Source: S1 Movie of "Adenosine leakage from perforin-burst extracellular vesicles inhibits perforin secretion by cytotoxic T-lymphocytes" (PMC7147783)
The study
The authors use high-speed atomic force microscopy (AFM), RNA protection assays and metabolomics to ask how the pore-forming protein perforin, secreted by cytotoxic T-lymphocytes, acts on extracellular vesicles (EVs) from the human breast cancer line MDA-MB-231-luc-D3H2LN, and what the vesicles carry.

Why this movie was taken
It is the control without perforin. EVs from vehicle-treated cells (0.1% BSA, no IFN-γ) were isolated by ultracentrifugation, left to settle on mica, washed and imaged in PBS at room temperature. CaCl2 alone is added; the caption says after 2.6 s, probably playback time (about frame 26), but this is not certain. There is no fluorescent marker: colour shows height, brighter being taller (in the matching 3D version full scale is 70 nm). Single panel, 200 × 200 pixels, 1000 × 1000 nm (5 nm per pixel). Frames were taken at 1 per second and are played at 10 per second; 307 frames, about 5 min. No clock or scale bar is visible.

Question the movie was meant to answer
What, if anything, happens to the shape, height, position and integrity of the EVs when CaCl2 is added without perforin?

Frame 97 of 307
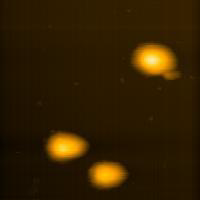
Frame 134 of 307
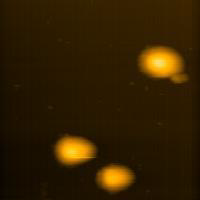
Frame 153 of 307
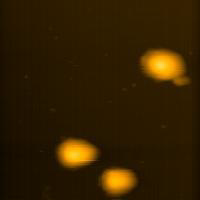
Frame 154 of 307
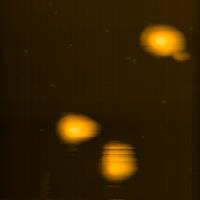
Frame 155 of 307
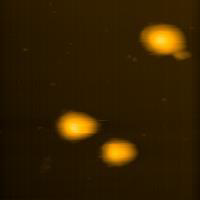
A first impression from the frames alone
One closed vesicle loses about a third of its height without perforin, then levels off, with too little widening to keep its apparent volume. Seen: the summit sinks from about frame 84, passes below the left-hand neighbour near frame 170 and is nearly level after about frame 220, roughly 30-40% lower. No hole, rim or sudden step appears. The attached body and nearby mica keep their heights, so a height-scale change is unlikely. Inference: the outline at half height widens only by some 5-10%, which does not seem enough to offset the loss, so the apparent enclosed volume probably falls. Water or solute could leave slowly through a tiny defect, water could leave an intact membrane as the bath becomes more concentrated (added CaCl2, evaporation), or the tip could press deeper into a softening dome. Levelling off suits a new balance of adhesion, membrane tension and remaining contents. A purely osmotic cause should affect all three vesicles at once, which is not seen. It matters because lost height alone cannot then be scored as perforin damage.

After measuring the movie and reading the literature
Control vesicle flattens by a third without perforin
In the one control recording without the pore-forming protein, one of three cancer-cell vesicles slowly sinks by about 30% while widening (the other two by about 15%), as much sinking as in the two vesicles the paper shows shrinking after perforin; why it sinks is untested.

What cannot be tested comes first. There is one perforin-free recording, with three vesicles, and no raw heights, force record, paused-scan or no-calcium run. The cause of the change below is therefore inferred.

The movie asks whether tumour-cell vesicles stay intact when calcium alone is added. They do not burst, but they do not stay unchanged. Measured above local mica, the tallest of three vesicles sinks from about 58 to 41 nm, a 30% loss, between about frames 66-84 and 261, then holds level. Mica and the small attached body stay steady, and the decline runs smoothly through feedback glitches, so the loss is real in the images.

The first reading needs two corrections. The other two vesicles also sink, by 14% and 15%, more slowly or later. And the widening is larger than stated: half-height diameter grows from 119 to about 145 nm, although about half is broadening shared by all three. Apparent volume ends within 5% of its start and about 8% down relative to the neighbours. Counted from frame 86 it falls 15%, against 7-10% in the neighbours. So a loss of roughly a tenth is possible; a loss as large as the height drop is not supported. Cap models could not settle this, because they imply impossible membrane stretching.

The best reading is that a soft, pointed and lobed vesicle slowly spreads into a smooth flattened dome. Adhesion to mica, calcium and repeated tip contact are all plausible drivers. The onset lies near a shared change in image width at frames 70-86, so an imaging-force trigger is possible. Osmotic shrinkage is very unlikely: the Methods volumes give about 1.3 mM calcium, or 4 mOsm (my calculation).

The control matters because the paper reads sinking as a perforin effect. It marks height reduction in Fig 1B and S2B, proposes shrinkage as a perforin mechanism, and reports pre-rupture shrinkage only in IFN-γ vesicles. In the perforin movies, 2 of 7 measured vesicles sink 25-30%, one sinks 15%, and four change by 7% or less. The control's 1 of 3 falls in the same range. The two perforin vesicles widen less and lose 20-23% of apparent volume, so width might separate emptying from flattening, but that contrast is confounded and stays a lead. The bursting result is untouched.

Vesicle spreading on surfaces and its dependence on imaging force are known (PMC7396484; PMC9456267). What I did not find reported, in the passages and figures opened, is this time course inside the paper's own negative control.

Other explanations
(a) Slow leak with volume loss as the main change: roughly 10-15% loss is allowed; not tested by a dye. ~15%.
(b) Osmotic loss from CaCl2 or evaporation: 2 uL of 0.1 M in ~150 uL gives ~1.3 mM, +4 mOsm, 1-2% volume (calculation); onset follows addition by 40 s or more. <3%.
(c) Deeper tip indentation or force drift with an otherwise unchanged vesicle: imaging force is known to alter vesicle height and width and explains shared trends. Against it alone: the attached body keeps its height and the outline reshapes. Not tested. ~20%.
(d) Height-scale or LUT error: unlikely, since mica and attached body are steady and losses are unequal (30/14/15%). ~2%.
(e) Tip blunting explains shared broadening, not the summit loss; the shared teardrop and shoulder look like tip or feedback effects (inference).

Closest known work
Nearest, PMC7396484 (opened in passages): AFM protocol for liposomes and EVs; spreading conserves area and lowers volume, and imaging force changes height and width. Same physics; the passages read give no live time course of a single EV. Left as new: the time course in this paper's own control and its match to the perforin readout.
PMC9456267 (opened in passages): exosomes on mica at 1 h versus 20 h, later sizes larger, partly ascribed to membrane stretching by adhesion; population data, hours.
PMC9769862 (opened in passages): HS-AFM of bacterial membrane vesicles on cells, height and shape stable 20-40 min; opposite outcome, different vesicle and substrate.
PMC13019682 (not opened; search snippet): MDA-MB-231 and HEK exosomes deform on immobilisation; covalent chemistry.
PMC7822188 (not opened): EV mechanics by AFM.
PMC7147783 (source, opened): height reduction reported with perforin only.

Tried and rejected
Feedback glitches as cause: steps too small. LUT non-linearity: alternative scale gives nearly the same loss, but the exact LUT was read by eye only. Frame-27 offset test: unusable. 3D movie as an independent height scale: rejected, since its grey roughly follows the RGB mean of the colour picture. Tip-convolution models as proof of constant volume: rejected, since they give unphysical area growth. Osmotic cause: too small by calculation. S3 apparent volumes are approximate because windows include neighbours.

